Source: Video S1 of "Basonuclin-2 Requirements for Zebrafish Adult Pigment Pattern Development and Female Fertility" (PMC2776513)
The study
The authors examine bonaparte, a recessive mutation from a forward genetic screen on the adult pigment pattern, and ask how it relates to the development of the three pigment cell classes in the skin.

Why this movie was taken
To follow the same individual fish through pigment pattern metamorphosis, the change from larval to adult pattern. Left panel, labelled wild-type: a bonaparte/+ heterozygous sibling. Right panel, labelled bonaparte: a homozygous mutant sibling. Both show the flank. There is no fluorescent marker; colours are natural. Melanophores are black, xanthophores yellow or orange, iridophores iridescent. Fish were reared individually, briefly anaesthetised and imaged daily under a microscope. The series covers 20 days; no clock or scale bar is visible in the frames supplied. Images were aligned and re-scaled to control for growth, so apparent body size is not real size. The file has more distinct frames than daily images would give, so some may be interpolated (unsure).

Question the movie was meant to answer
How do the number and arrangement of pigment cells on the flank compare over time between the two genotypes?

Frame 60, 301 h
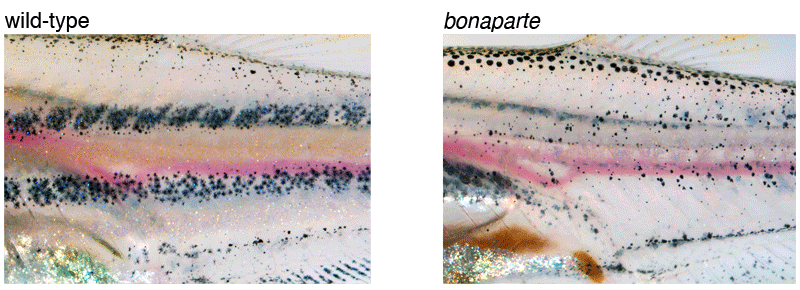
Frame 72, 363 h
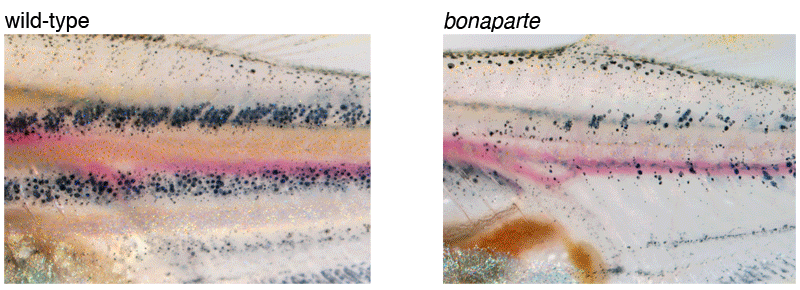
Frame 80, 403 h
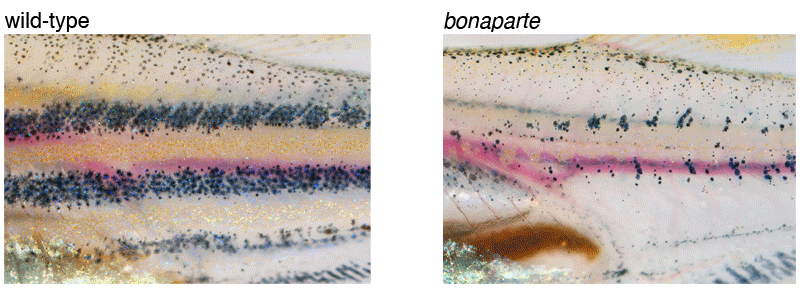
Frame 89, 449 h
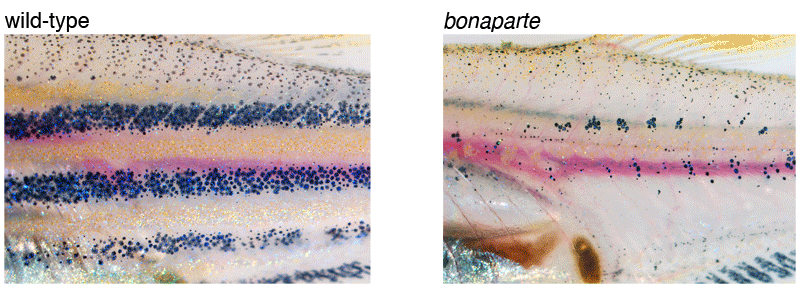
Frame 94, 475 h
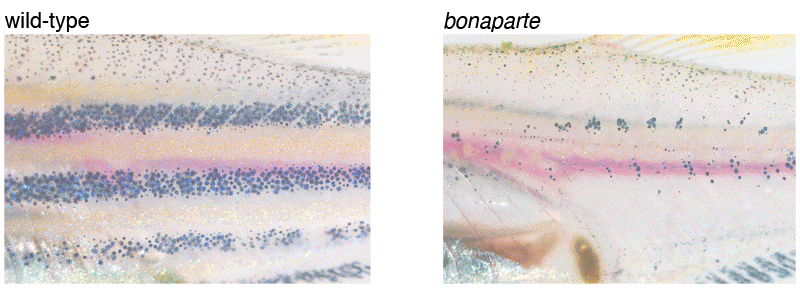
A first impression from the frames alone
A segment-like repeat in both genotypes: mutant clusters and oblique wild-type gaps share about the same spacing. Seen: from 301 h the wild-type dorsal stripe is cut by regular oblique pale gaps that persist through branched (327, 403 h) and compact (352, 449 h) melanophore states. The mutant's surviving dorsal melanophores sit in discrete groups that keep their places from 301 to 449 h, at about the same interval. The wild-type ventral stripe is much less clearly divided. Established: longitudinal stripes are usually explained by pigment cell interactions and the horizontal myoseptum, which need no repeat along the body. Inference: myosepta, segmental nerves or vessels, or scale rows may give melanophores local routes or survival niches, which cell scarcity exposes. Gap persistence argues against melanosome movement as the cause, but scale margins could simply mask cells.

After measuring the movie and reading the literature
Body-segment rhythm hidden in a zebrafish stripe
In one normal young zebrafish the upper dark stripe is cut into slanted blocks about one body segment long, while a matching rhythm in the last pigment-cell clumps of one mutant sibling is only suggestive.

Zebrafish stripes run along the body and are usually explained by interactions among pigment cells, starting from the horizontal myoseptum. The question was whether one normal and one bonaparte (bnc2) mutant sibling also show a repeat along the body. The decisive test, placing gaps and clumps on individual segment boundaries, was tried and failed, so cause is open.

What is seen in the normal fish is clear. Oblique pale lines cut the dorsal melanophore stripe, with an autocorrelation peak at 32-33 px in 10 of 10 frames from 60 to 89. They lean one way in 7 of 7 frames. Nine gaps at frame 45, about 225 h, match nine at frame 89 within 9 px, while the cells pass between branched and compact states. Two days between, frames 50 and 55, are less regular. The ventral stripe has a weaker repeat near 30 px; its lean is ambiguous.

The mutant is much less certain. Five dorsal clumps, 28.0 +/- 2.4 px apart, keep their places from frame 65 as scattered cells vanish. But when whole clumps are placed at random and slope is optimised equally, only 1 of 10 dorsal frames (frame 89, p = 0.004) and 0 of 10 ventral frames beat chance. Clumps further back fall off the interval.

Is the interval a body segment? Myoseptum-like streaks repeat at 30-33 px in the normal fish at frames 20-35 and at 28.5-30.5 px in the mutant at frames 35-55, but at 31.5-34 px later. That fits the normal dorsal stripe and leaves the mutant undecided. Scale rows are not excluded. Because panels are rescaled separately, equal spacing between genotypes cannot be tested in pixels.

The paper prints the clusters and calls them residual, and shows bnc2-expressing cells near vertical myosepta. The passages read do not describe spacing or gaps. The nearest opened paper shows pigment precursors entering the skin along nerves and vertical myosepta; another reports segmental clusters of early iridophores. What remains new is a lasting division of a finished normal dorsal stripe, in one fish.

Scarcity alone is a poor cause: kit mutants with a third of the melanophores keep unbroken stripes, and the stripe here is divided while crowded.

Verdict: the wild-type dorsal repeat is real and probably segmental; the mutant dorsal repeat is suggestive; the mutant ventral repeat is not supported. Imaging several siblings with myosepta, nerves and scales labelled would decide.

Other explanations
1. Scale rows, masking or guiding cells: about 20%. For: scale rows can be roughly segmental, so period cannot exclude them; scales and stripes form at the same time (abstract of PMC10495112). Against: gaps have one dominant slope and no scale edges are visible. Not excluded.

2. Self-spacing or chance clumping: about 10% for wild-type, about 45% for the mutant. For: the clump null explains 9 of 10 mutant dorsal frames and 10 of 10 ventral frames. Against: 4 even intervals held from frame 65 to 89, and frame 89 passes.

3. Cell scarcity alone exposes the repeat: weak. Kit (sparse) mutants with about a third of the melanophores are reported to form uninterrupted stripes, and the wild-type stripe here is divided while crowded.

4. Movie artefact: unlikely for the wild-type. Gaps are in the undissolved daily images and faintly in Fig 1E. Rescaling makes pixel intervals in the two panels not comparable, so the stated 'same spacing' in both genotypes cannot be tested directly.

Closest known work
Nearest: PMC3098192 (opened in passages): pigment precursors enter the hypodermis along nerves and vertical myosepta. Same: segmental supply. Left as new: a lasting, regular division of the finished wild-type dorsal stripe, in one fish.

PMC4446668 (opened in passages): iridophores appear in segmental clusters, then merge; kit mutants with a third of the melanophores keep unbroken stripes. Differs: iridophores, transient.

PMC2776513 (source, opened in passages): same fish, clusters named; no spacing described in the passages read.

PMC3667786 (opened in passages): bnc2+ cells first along horizontal and vertical myosepta; no segment-spaced clusters in the passages read.

PMC3711038 (opened in passages): transparent mutant stripes break into spots, attributed to iridophore loss.

PMC5482984, PMC3420941, PMC3098193 (opened in passages): tissue environment, melanophore survival, nerve origin; no segmental melanophore spacing in the passages read.

PMC10495112 (not opened; abstract): scales and stripes form together.

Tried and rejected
Mutant dorsal clusters against vessels or bright streaks: sign unstable. Mutant ventral cells against streaks: r -0.54 at frame 35, then no fixed offset at frames 40-60. Wild-type gaps against lines above the stripe: strong only at frame 60 (r about -0.6, i.e. pink over the blocks rather than the gaps) and slope dependent. Dorsal streaks in the mutant: no consistent period. Early wild-type streaks gave other periods (18 px at frame 5, 25 px at frame 15) and late ones were unstable. The first mutant null was replaced by a stricter one. A direct comparison of 33 px with 28 px was rejected because panels are rescaled separately. The first streak run stopped with an error after part of its output.

